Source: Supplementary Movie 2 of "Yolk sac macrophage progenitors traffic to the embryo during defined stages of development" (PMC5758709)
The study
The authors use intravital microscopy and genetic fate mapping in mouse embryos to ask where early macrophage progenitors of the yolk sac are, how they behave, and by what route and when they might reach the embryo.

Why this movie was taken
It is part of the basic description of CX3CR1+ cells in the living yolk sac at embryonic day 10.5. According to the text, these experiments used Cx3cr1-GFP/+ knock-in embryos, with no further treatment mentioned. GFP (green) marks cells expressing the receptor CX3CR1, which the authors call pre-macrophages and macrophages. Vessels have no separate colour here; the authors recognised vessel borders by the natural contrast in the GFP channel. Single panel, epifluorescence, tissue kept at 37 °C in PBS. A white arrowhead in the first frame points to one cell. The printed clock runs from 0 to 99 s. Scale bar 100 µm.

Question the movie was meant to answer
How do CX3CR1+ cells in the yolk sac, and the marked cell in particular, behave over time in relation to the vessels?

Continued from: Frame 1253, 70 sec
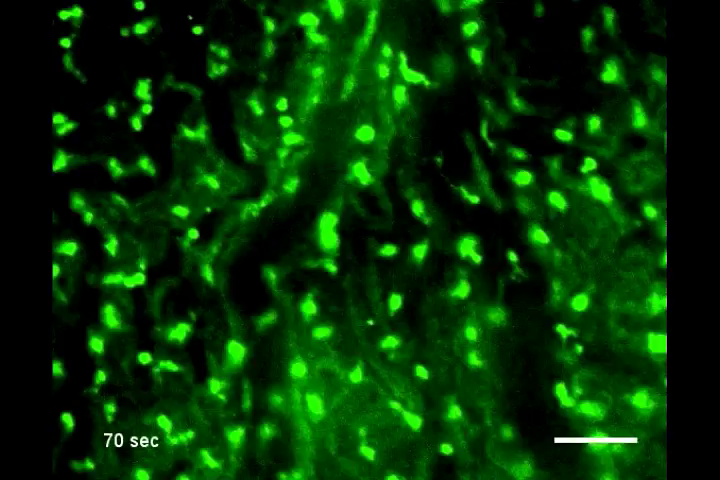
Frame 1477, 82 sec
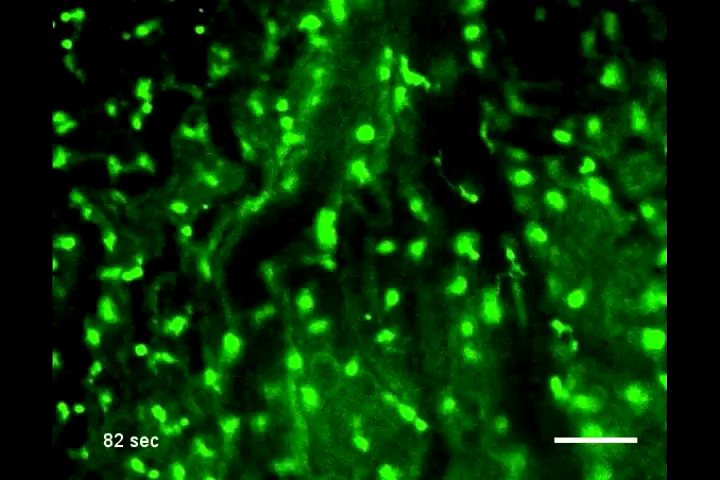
The yolk sac circulation keeps carrying CX3CR1+ cells after the marked cell's exit along the central vessel. Neither that cell nor its pointer returns, so where it went beyond the field is not shown.

At 74 s, two dim streaks roughly 65 to 75 µm long follow the bend of the dark channel and its continuation. They were absent two seconds before and are gone two seconds later, so these are probably fast cells smeared within a perfused lumen. By 82 s, a faint streak lies beside the spindly branched cell, and a broad elongated profile has newly appeared nearby. That profile could be a slower cell or a brief overlap.

In smaller branches, a round cell newly abuts an elongated cell while two round cells nearby have gone; one may be the same cell, moved and lodged. The long-arrested round cell beside its elongated neighbour stays put, as do branched cells. Tissue retention, intravascular lodging and rapid transit thus coexist.

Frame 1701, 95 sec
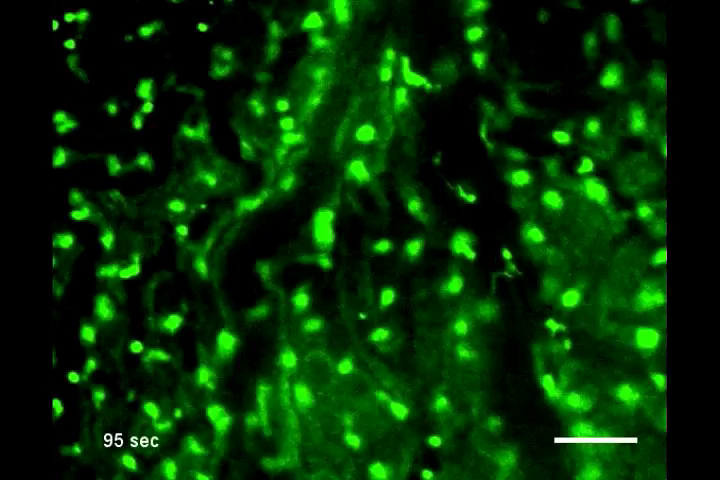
A side branch of the yolk sac vasculature is carrying a round CX3CR1+ cell on slow, nearly continuous flow, without the long arrest seen in the marked cell. If it is one cell throughout, it covers roughly 240 µm in 13 seconds, in two-second steps of about 25 to 60 µm, passing several fixed cells before meeting or overlapping another. A second round cell then enters the same route behind it. At nearly 20 µm/s this is perfusion, far too fast for crawling.

Not all round cells are moving: one beside a fixed elongated cell holds throughout, so being round does not predict release. The broad profile near the spindly cell fades within two seconds, favouring brief passage. The round cell that abutted an elongated neighbour also leaves that quickly, so my suggestion that it had lodged there looks wrong.

Transient streaks in the central vessel and dark channel show faster transit continuing, while the spindly cell stays anchored, as expected of a tissue macrophage.

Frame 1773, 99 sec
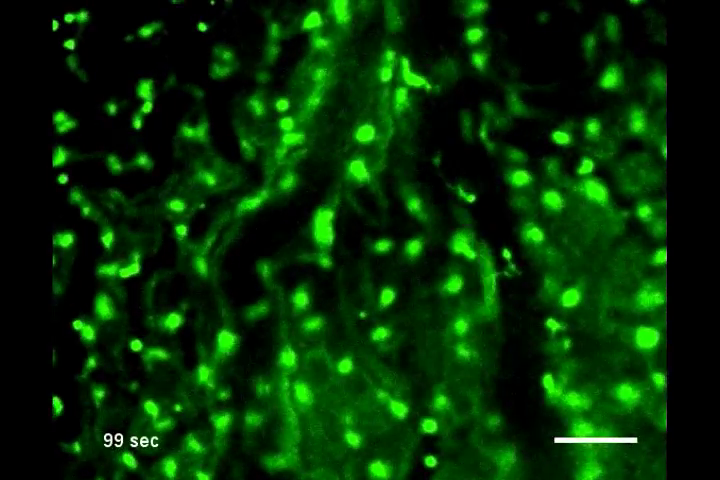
Slow flow in the side branch now carries two round CX3CR1+ cells in single file past fixed cells, so a meeting there delays transit without ending it. The leader probably leaves the cell it had met and moves about 45 µm on in four seconds. The follower advances about 13 µm per two-thirds second, much the same each time, then slows to roughly 3 µm against a fixed irregular cell before edging about 9 µm along its side. That local slowing fits friction, brief adhesion or a narrowing, though overlap at different depths could mimic contact.

Two more round cells creep 15 to 20 µm in tandem in another part of the tissue, while the one beside a fixed elongated cell still holds. Streaks come and go around the bend of the dark channel, and one about 85 µm long appears beside the spindly cell, which stays put. The marked cell has not returned. Over the movie, its lodging, slipping and loss to flow look like one course among several: fixed cells stay in the tissue while others travel, pause and move on inside vessels.

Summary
The E10.5 yolk sac holds CX3CR1+ cells in at least two states. Branched or angular cells keep their places in the sheet, as expected of tissue macrophages, and their shapes were clearest once focus improved by 11 s. Compact round cells are often, but not always, mobile: blood flow carries them, they stop, and some move on. Transit ranged from over 100 µm in about a second (1 s) to roughly 10-20 µm/s in side branches (23-35 s, 82-95 s), while streaks in the large vessels showed faster traffic. Bursts and a brief shared slowing (6 s, 36 s) may reflect the heartbeat, but no regular rhythm common to the vessels could be resolved at about five images per second.

The marked cell, already in place at the start, was joined by a second cell at 5 s. The pair slid about 15 µm between 11 and 14 s and another 35 µm or so soon after, then came apart at 16.5 s: one cell left through the central vessel and the other lodged at the end of a fixed elongated cell. The lodged cell stayed for about 45 s, while a newcomer reached it at 37 s and one cell left by the same outlet at 38-39 s. It crept off with increasing speed from 57 s, reached the central vessel's edge by 65 s, and was swept about 250 µm along that vessel and out of the field by 66.5 s. Other cells kept travelling until 99 s.

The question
CX3CR1+ cells follow different courses: many stay fixed in tissue, while others travel within vessels, pause and move on. The marked cell lodged in a small branch, slipped in steps, lodged again, and then rejoined the stream of the large central vessel. The movie answers the question largely. Flow-driven movement is clear, because the speeds exclude crawling (1, 14, 23 and 35 s), and the release and exit of the marked cell are seen directly (57-66.5 s). Arrest inside the vasculature is well supported, because three cells in turn left this branch by one outlet (17, 39 and 65 s). Several points remain open: which of two touching cells stayed at 16.5 s, probably but not certainly the same cell stayed at 38 s, and whether adhesion or a narrowing held it. Vessels are unlabelled and depths overlap. How the marked cell entered the vessel is not shown, and no frame shows a cell crossing a vessel wall or reaching the embryo.

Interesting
1. One site held a cell for about 45 s while another cell left it at 38 s, probably by slipping past, and paired cells released separately elsewhere (14 s). This suggests local retention that leaves the lumen open, such as a sticky endothelial patch, more than complete plugging. Confidence is moderate. Label endothelium, image in 3D, and block selectins or integrins while measuring dwell time.

2. The marked cell lodged at the tip of a fixed elongated CX3CR1+ cell lying along its branch (17-62 s), and other travelling cells slowed beside fixed ones (35 s, 95-99 s). Fixed macrophages might mark or create retention sites, but overlap or chance in a crowded sheet could explain this. Confidence is low. Compare stops with randomised positions in 3D data, then ablate individual fixed cells.

3. Neighbouring vessels moved cells at very different speeds, and one junction offered alternative routes (6-11 s). Vessel architecture might therefore set which progenitors leave and when. Confidence is high for unequal speeds, low for the consequence. Map flow with a plasma tracer while recording the heartbeat, alter flow reversibly, and track photoconverted cells into the embryo.

